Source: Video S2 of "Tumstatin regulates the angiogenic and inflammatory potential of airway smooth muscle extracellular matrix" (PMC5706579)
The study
The authors treat cultured human airway smooth muscle cells, from people with or without asthma, with recombinant tumstatin (a fragment of collagen IV) or vehicle, remove the cells, and test how other cells behave on the extracellular matrix left behind.

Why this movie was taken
It is the vehicle control for the asthmatic matrix in a neutrophil migration assay. Primary human neutrophils were seeded in a channel slide (IBIDI µ-slide) coated with decellularized matrix from asthmatic muscle cells given vehicle (dialysis buffer) without tumstatin. An IL-8 gradient (100 pg/ml) was the chemoattractant. Single grey-scale panel; no fluorescent marker is mentioned. Images were taken every 30 s for 1 h (121 frames). No clock or scale bar is printed. The main text does not give the scale, which side of the frame has more IL-8, or what the diagonal line is. Companion movies show non-asthmatic and tumstatin-treated matrices.

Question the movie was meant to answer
How do neutrophils move on this matrix over 1 h in an IL-8 gradient: how far, how fast, how straight, and in what direction?

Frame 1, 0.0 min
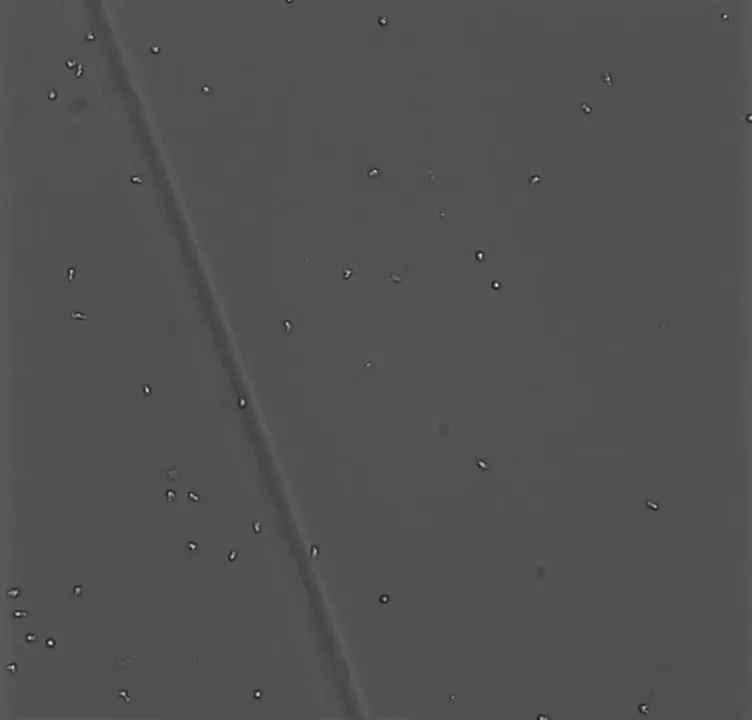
Human neutrophils are sitting on a cell-free matrix laid down by asthmatic airway smooth muscle, in a channel carrying an IL-8 gradient. In other work, IL-8 acts through the G-protein-coupled receptors CXCR1 and CXCR2, and the side of the cell with more receptor occupancy builds a Rac-driven actin front while RhoA and myosin contract the rear. Integrins and other adhesion receptors give traction, so matrix composition can alter speed and persistence even when the chemoattractant is unchanged. This matrix received only vehicle, so the movie sets the baseline against which tumstatin's effect is judged.

Roughly forty neutrophils lie mostly singly, so crowding should constrain few of them. Many are already elongated, bent or irregular, which suggests they have attached and begun to polarize; a few are compact and round, probably unpolarized or loosely attached. A few faint outlines, including one beside a small group, may be cells spread thin and flat, though contrast here comes only from refraction. The long axes point in various directions, so no common heading is evident. More cells lie on one side of the diagonal line, but a single frame cannot separate uneven seeding from migration, and the line's identity and the IL-8 source side are unknown.

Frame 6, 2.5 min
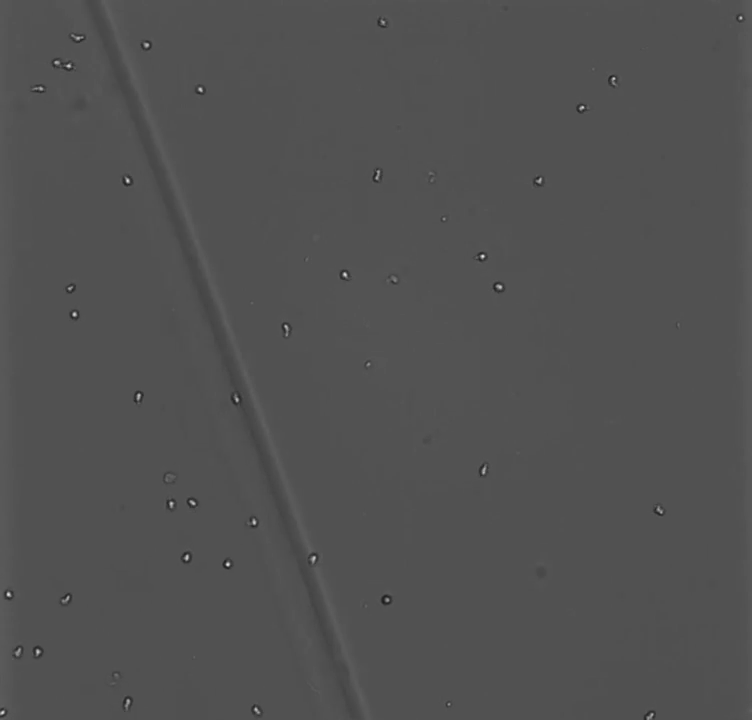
Most neutrophils are now crawling, so the matrix supports active movement and not just attachment. Cells on the crowded side of the line commonly move about one body length or more in 2.5 min, many away from the line or toward its lower end, and at least one leaves the field. Individual cells stretch, bend and shorten between frames, as expected if actin protrusion at the front alternates with myosin-driven retraction of the rear. One compact cell elongates as it advances, while an elongated one rounds up with little net movement.

Across the line most cells shift less, several in the opposite direction. The line itself stays fixed, so stage drift cannot explain this, but some specks also move, so slight fluid flow may contribute. No single IL-8-directed heading is evident yet; weak gradient sensing or IL-8-stimulated random motility would both fit. One isolated cell stays round and almost stationary, supporting the earlier reading that it is unpolarized. The faint, possibly flattened cell moves only slightly.

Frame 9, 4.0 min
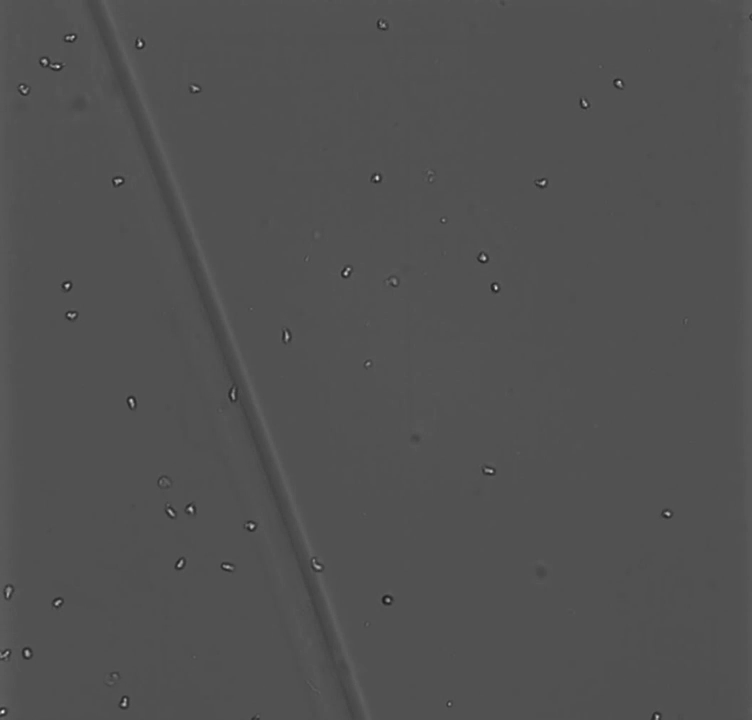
The neutrophils keep crawling by repeatedly rebuilding their front and rear, but the population still lacks one heading. On the crowded side of the line, the fastest cells cover about a body length in 1.5 min, mostly away from the line; lower down, several head toward its lower end. Across the line movement is generally smaller, and several outer cells travel the opposite way, with one almost out of the field.

In the small group, one neutrophil briefly forks, then resolves into a single long axis, probably as competing actin-rich protrusions give way to one dominant front. Another rounds up while still advancing, then elongates again, so a round outline alone need not mean an unpolarized cell. The isolated round cell remains almost stationary.

The faint cell beside the group now shifts about half a body length with its neighbours, yet it keeps a rounded outline and puts out no protrusion. Slow flow could be carrying it, since some specks drift too, and crawling is not shown. Two cells at the line move oppositely along it, perhaps through contact guidance.

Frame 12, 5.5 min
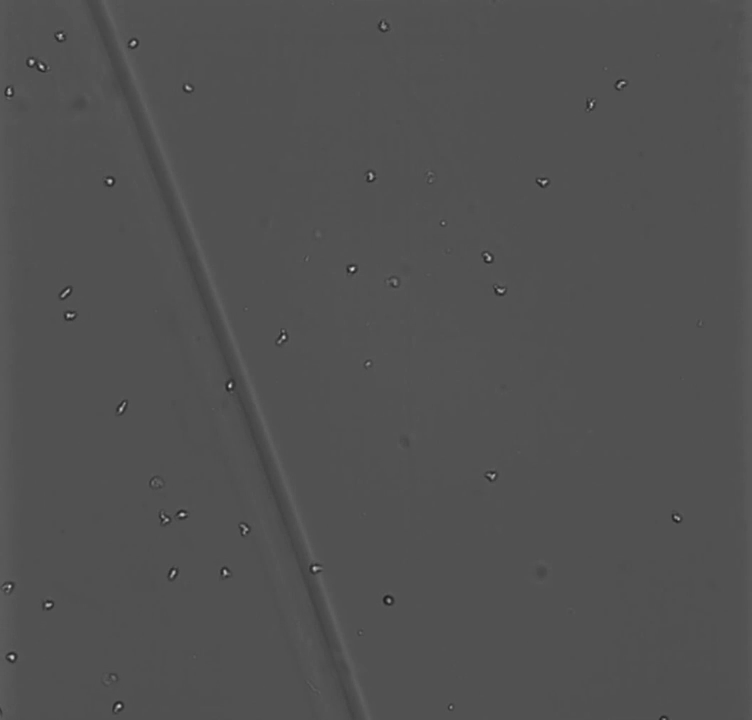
The neutrophils keep crawling and reshaping, but their headings now look like a spread outward from mid-field instead of one shared direction. Beyond the line on the crowded side, most move outward by about half to one body length, while outer cells on the opposite side move the other way. Some drifting specks follow this divergence, as does the faint round cell, which keeps its outline, so passive drift probably contributes and could inflate measured migration.

Drift cannot explain everything: close neighbours move by different amounts, and two mid-field cells move in opposite directions. In the small group, one elongated neutrophil becomes three-pronged while its neighbour narrows to one axis; another near the line also forks. Competing actin-rich fronts, repeatedly lost and replaced, could explain this and would limit persistence.

The upper cell at the line continues along it; the lower barely advances and extends across it, weakening the contact-guidance idea. The stationary round cell lies near the centre of the divergence, so its position alone cannot prove firm attachment.

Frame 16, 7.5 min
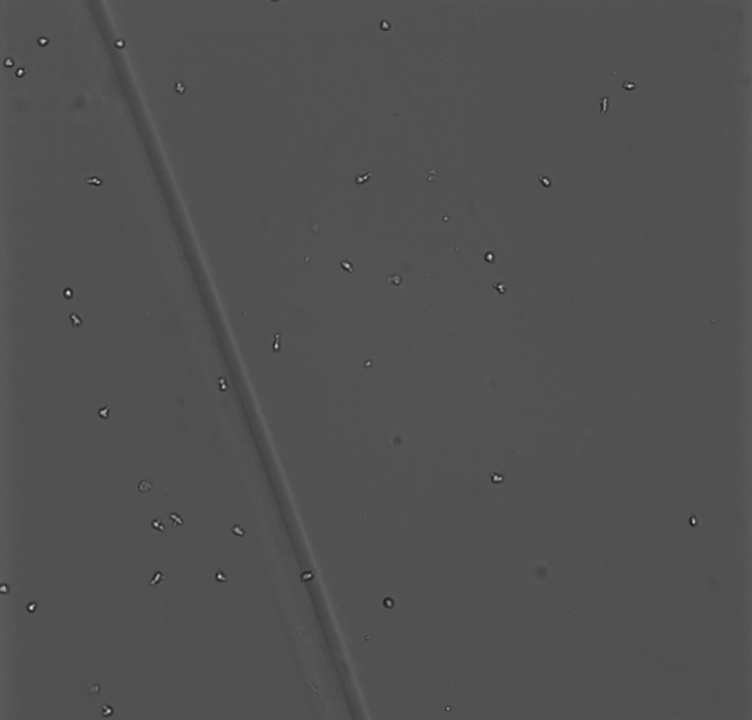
The neutrophils keep spreading outward to either side of mid-field, and most outer cells gain about one body length in two minutes while central ones gain much less. Several leave the field at its edges. Small drifting specks diverge similarly, so a share of this displacement is probably passive and cannot be credited to IL-8 sensing.

The best evidence for traction is a neighbouring pair on the crowded side: one holds its place and rounds up, while the other edges back toward the line, against the trend. These cells are probably gripping or crawling on the matrix as flow passes.

Remodelling stays fast. An outward-moving cell bends, straightens, rounds and turns triangular without stopping, while a neighbour in the small group forks and then regains one axis, again suggesting competing fronts.

The upper cell at the line now steps off it, the lower one shifts across it, and another arrives from the far side. The line therefore neither blocks nor consistently guides them. The round cell still barely moves.

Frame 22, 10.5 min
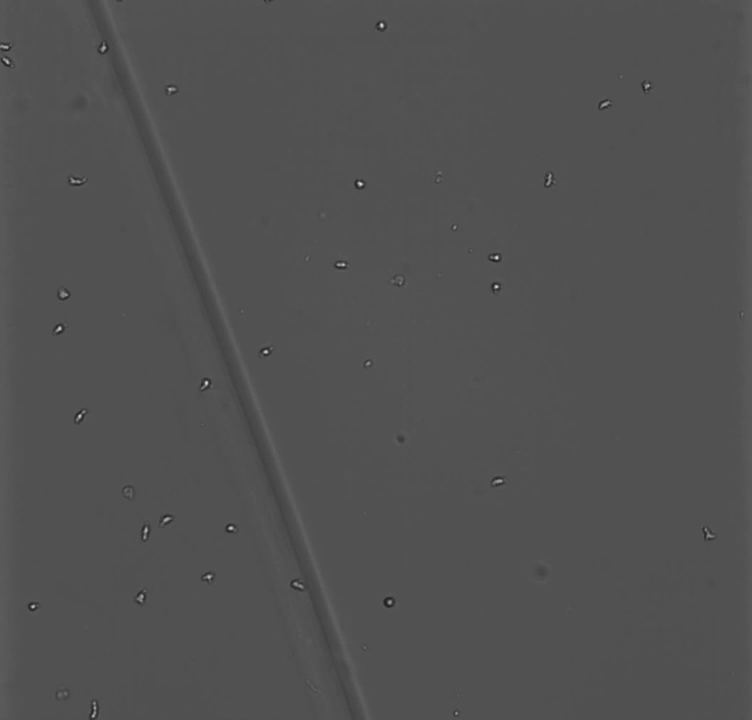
The neutrophils are still crawling, but slowly: many outer cells gain about one body length in three minutes. If a body is 10–15 µm long, that is roughly 3–5 µm/min, inside the 1–20 µm/min reported for neutrophils in various gradients and near the 3.4 µm/min measured toward the source in one IL-8 and fMLP device (PMC7158383).

Drift and grip now separate more clearly. A speck near one edge and a faint body low on the crowded side slide more than two body lengths outward, while neutrophils nearby gain about one and another on the crowded side holds its place. The faint round body by the small group, nearer mid-field, gains little more than one, like its crawling neighbours, so drift strengthens toward the edges. Blurred bodies, probably higher in the channel, move inward at the same time, as recirculating fluid would make them do. The neutrophils are therefore probably attached rather than carried along, although their outward bias may still include flow. Across the line, two neighbours move in opposite directions, which flow alone would not produce.

One neutrophil leaves the line, bending, stretching and becoming three-pronged before narrowing again, yet keeps advancing outward. Its front is probably rebuilt repeatedly around a retained heading, so forking need not abolish persistence as I suggested earlier. The lower cell has also come off the line; the isolated round cell remains still.

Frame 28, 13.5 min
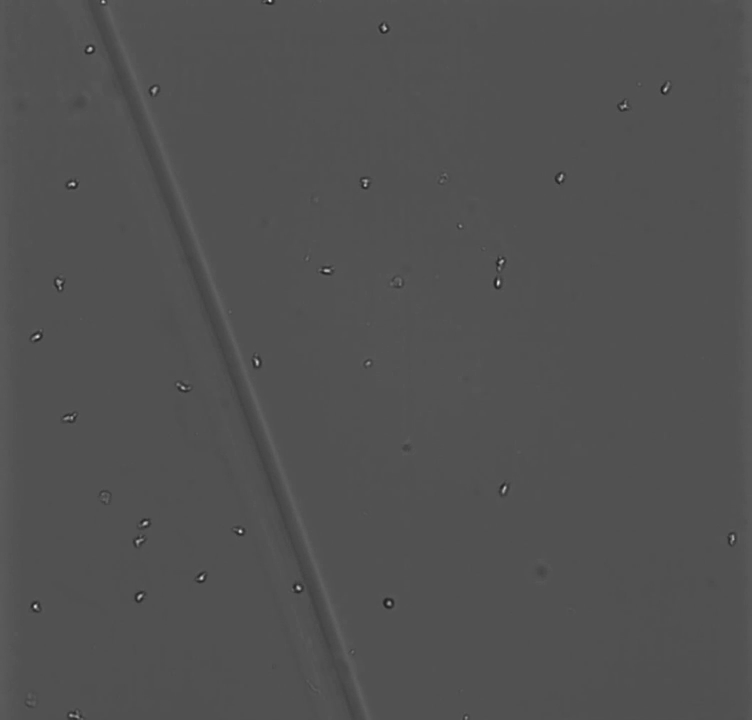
The neutrophils' grip now varies clearly from cell to cell. On the crowded side, a faint body near the outer edge slides outward almost two body lengths in three minutes, while two neutrophils in that region change shape but gain almost no ground, and another crawls back toward the line. These cells are probably anchored through adhesion receptors while actin and myosin keep reworking their outlines. Across the line, the outermost pair advances about one body length, as does a speck beside it, so drift could account for that displacement and my earlier separation of drift from grip does not hold there.

Steering is clearest in cells that turn. One neutrophil approaching the line swings its long axis parallel to it, and another beyond mid-field turns from outward movement toward the lower edge. Two neighbours there also draw closer, nearly touching. Neutrophils can attract one another through leukotriene B4, but chance is equally plausible here. No shared IL-8 heading has emerged, and the isolated round cell stays put.

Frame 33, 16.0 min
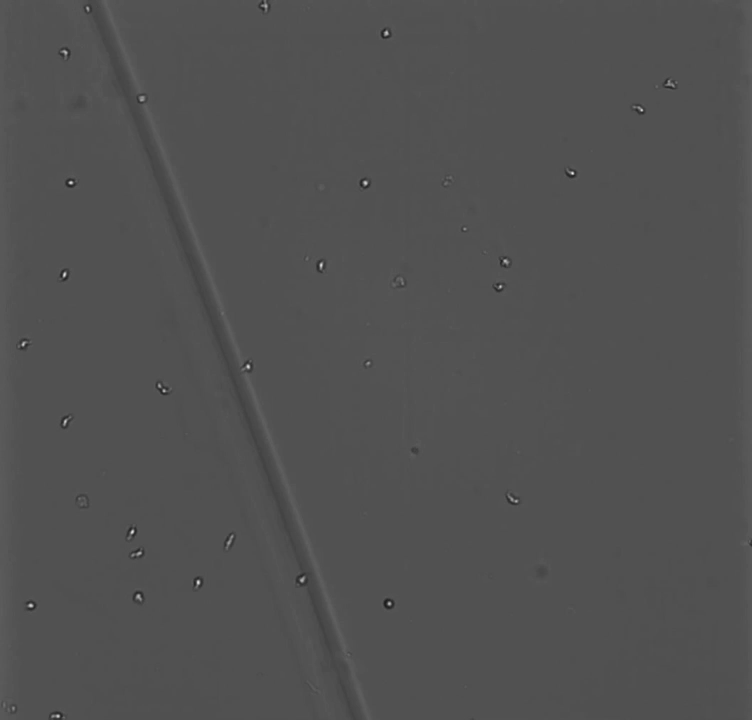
The neutrophils keep crawling with very unequal net progress, and the best evidence for active traction remains movement that disagrees with the passive drift. On the crowded side, two faint bodies slide outward nearly two body lengths in 2.5 min. Between their level and the top of the field, one neutrophil edges back toward the line and another barely shifts, so both probably hold the matrix. A bent neutrophil nearer the line also moves outward well over a body length, though drift may add to this. Passive objects travel further toward the edges than near mid-field, so outer tracks are the most likely to be inflated.

Two neutrophils step onto the line from the far side, and one on the near side stretches beside it, then shortens against it.

Beyond mid-field, the almost touching pair separates slightly, weakening the leukotriene B4 attraction I suggested. Another neutrophil there stretches and rounds up without net movement, so shape change alone does not produce migration. No common IL-8 heading appears.

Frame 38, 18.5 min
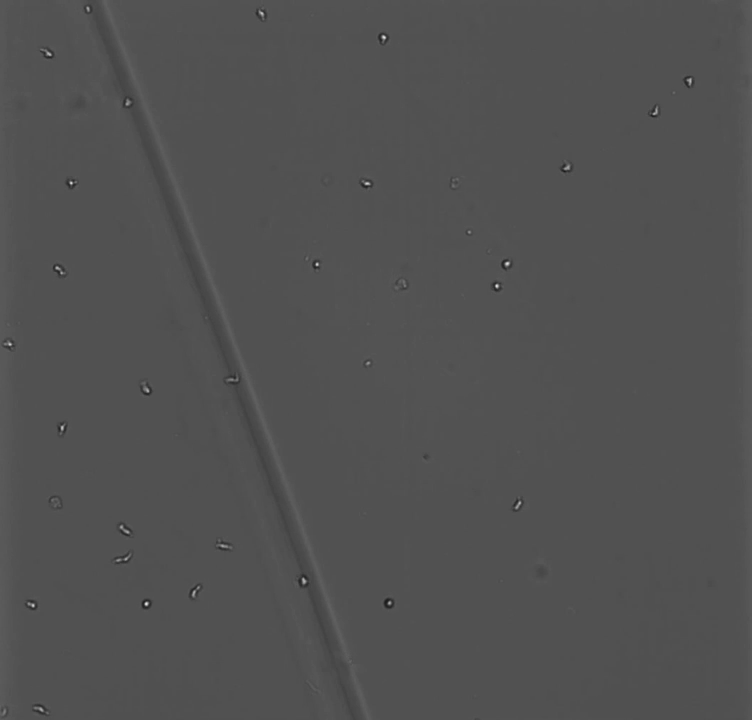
The neutrophils are steering by rebuilding their fronts, while passive drift continues around them. On the crowded side, a faint body slides outward at an almost constant rate, about two body lengths in 2.5 min, with its outline unchanged. Below it, a neutrophil advances about half a body length the other way, toward the line, forking and then rounding up. Across the line, another moves slightly inward while the outer pair shifts outward. Drift cannot explain these opposing moves, so both cells probably pull on the matrix.

Near the line, one neutrophil shortens, becomes three-pronged and then stretches along a new, nearly perpendicular axis with little net movement. Competing actin-rich fronts probably resolve in a new direction, so its turn costs distance. In the small group, the upper cell likewise holds place while reorienting, then moves off.

Two neutrophils work across the line toward the crowded side, while a third reshapes on it without advancing. Headings remain mixed, with no clear IL-8 direction, and the isolated round cell stays put.

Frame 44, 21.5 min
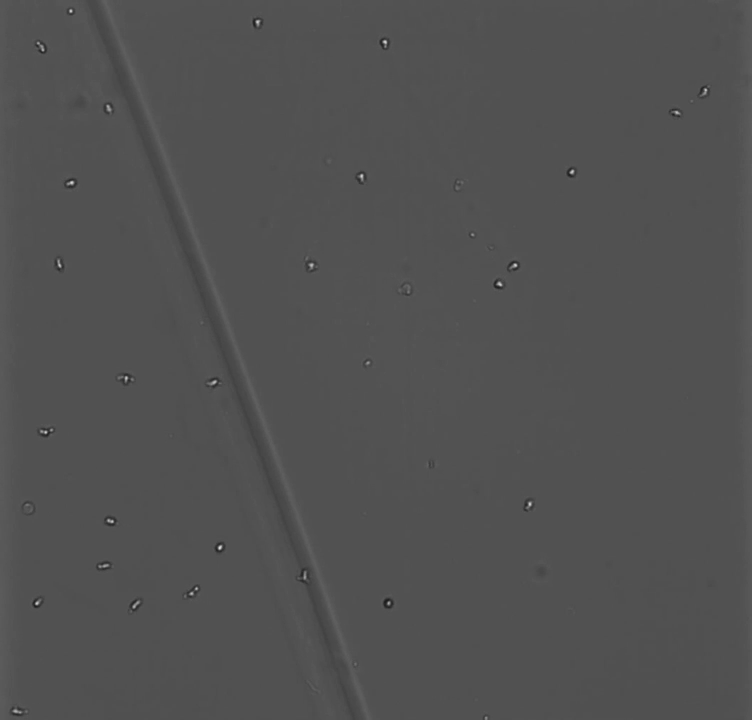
The neutrophils switch between polarizing, steering and stalling, each on its own schedule. In the small group, a compact round cell stays put until about 19 min, elongates by 19.5 min and shifts about half a body length. It then keeps reshaping with little further gain, so polarization probably started protrusion without sustaining migration. A neighbour closer to the line shortens, extends along a nearly perpendicular axis and becomes compact again, barely moving; its front probably never became dominant.

Two neutrophils leave the line toward the crowded side, each gaining about one body length. A cell near the crowded edge instead edges back toward the line, while a faint body passing above it drifts outward nearly two body lengths. That body's notched outline becomes a ring, perhaps by rolling, which fits loose attachment. Across the line, the outermost pair moves about as far as the speck between them, so drift could explain their displacement.

The isolated round cell remains still while a mid-field speck drifts about half a body length, modestly favouring attachment. No shared IL-8 heading appears.

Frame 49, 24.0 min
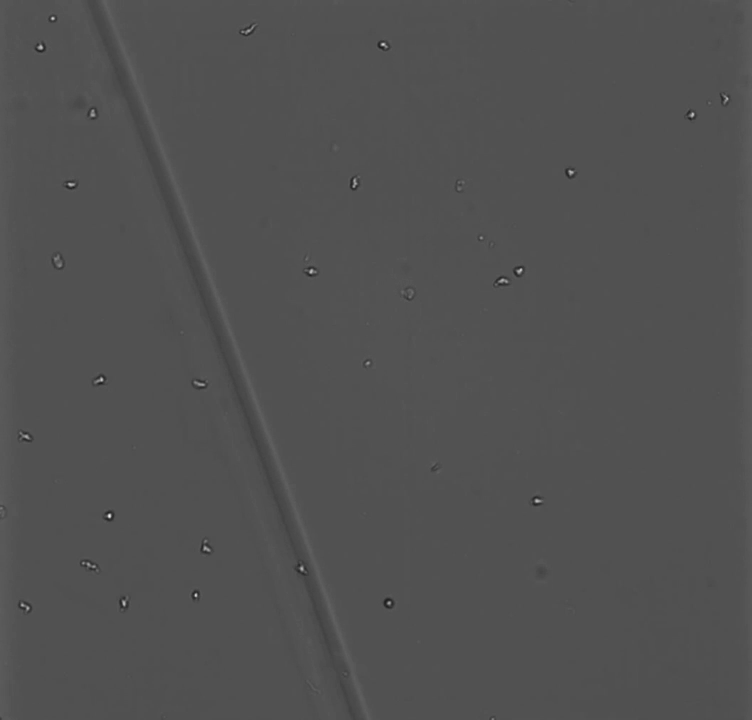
The neutrophils diverge in their grip and shape, and one abruptly changes state. On the crowded side, an elongated neutrophil near the outer edge becomes a broader, faint outline between 22.5 and 23 min, almost without moving, and stays that way. Sudden flattening onto the matrix is plausible; membrane damage with loss of refractility is another possibility. If it is damage, some of the faint bodies seen earlier may be dying cells or remnants, though none was seen forming.

Anchoring is clearest high on that side, where one cell holds its place while a small body beside it slides outward by about one body length. Lower down, a faint ring drifts nearly two body lengths and is leaving the field. A three-pronged neutrophil advances almost as far while resolving to a shorter form, so drift could account for much of its gain.

Two neighbours round up and stall, while a third elongates from a round shape and gains about one body length. The neutrophil on the line moves only slightly. No shared IL-8 heading appears.

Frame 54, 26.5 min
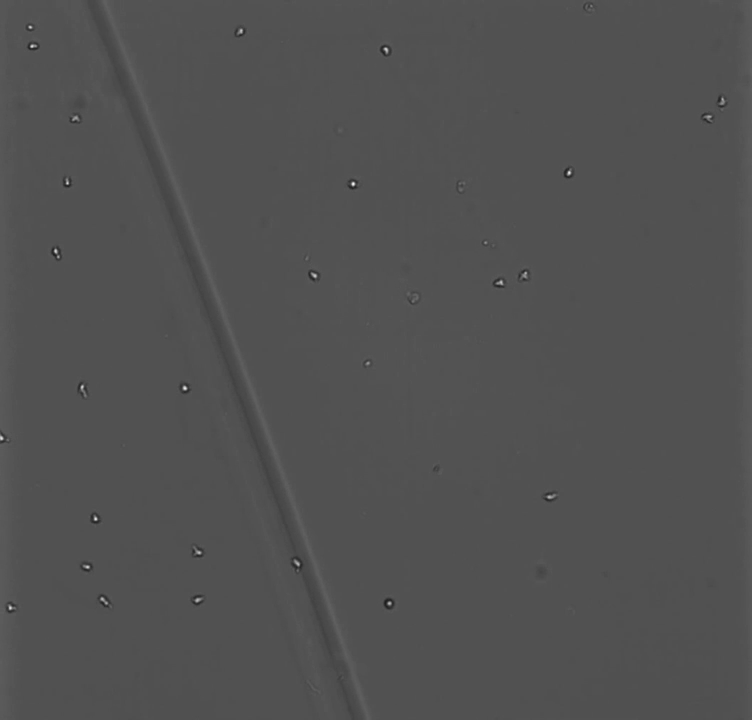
The neutrophil that abruptly went broad and faint on the crowded side has recovered. Between 24.5 and 25.5 min it narrows and regains its bright, refractile body, then forms a short long axis, all within less than a body length of where it spread. Transient flattening followed by actin-myosin rounding is therefore more likely than membrane damage, and it no longer supports reading the faint bodies as dying cells.

Across the line, the outermost pair closes up: the inner neutrophil advances about one body length outward while the outer one holds and edges slightly back. This weakens drift as an account of their behaviour here; leukotriene B4 attraction remains possible but unproven.

On the crowded side, many neutrophils move outward about as far as nearby specks, so that displacement says little about IL-8. Two low neutrophils resist: one shortens in place, while another elongates without gaining ground. Higher up, one swings its long axis about a quarter turn as it shifts outward. The line cell forks, then compacts. The isolated round cell stays still.

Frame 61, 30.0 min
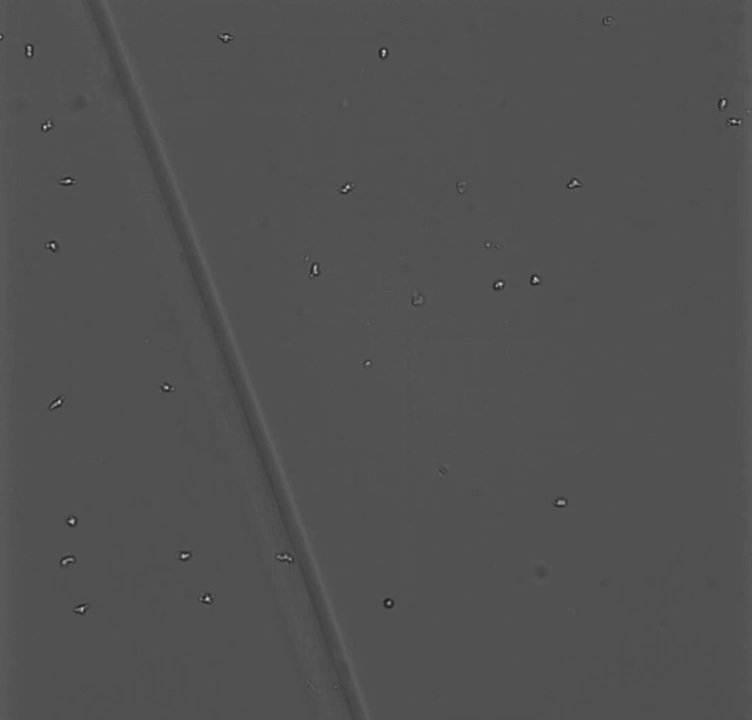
The neutrophils show grip and steering most clearly where neighbours in similar drift part company. At the top of the crowded side, a small body slides outward about two body lengths to the field edge, while the neutrophil beside it lengthens but barely moves. Another below holds its position as its long axis turns through about a right angle. Lower down, a neutrophil moves roughly half a body length toward the line, against the trend, stretching until 29.5 min and then shortening, as expected if rear contraction follows protrusion. These cells probably have adhesive traction.

One elongated neutrophil becomes compact and three-pronged at 29 min, then stretches along a new diagonal axis; a new dominant front probably reset its polarity. Its outward gain may still include drift.

Across the line, the inner member of the outermost pair passes its nearly stationary neighbour and continues outward, weakening the leukotriene B4 attraction suggested earlier. The line cell steps off toward the crowded side. The isolated round cell stays still, and no shared IL-8 heading emerges.

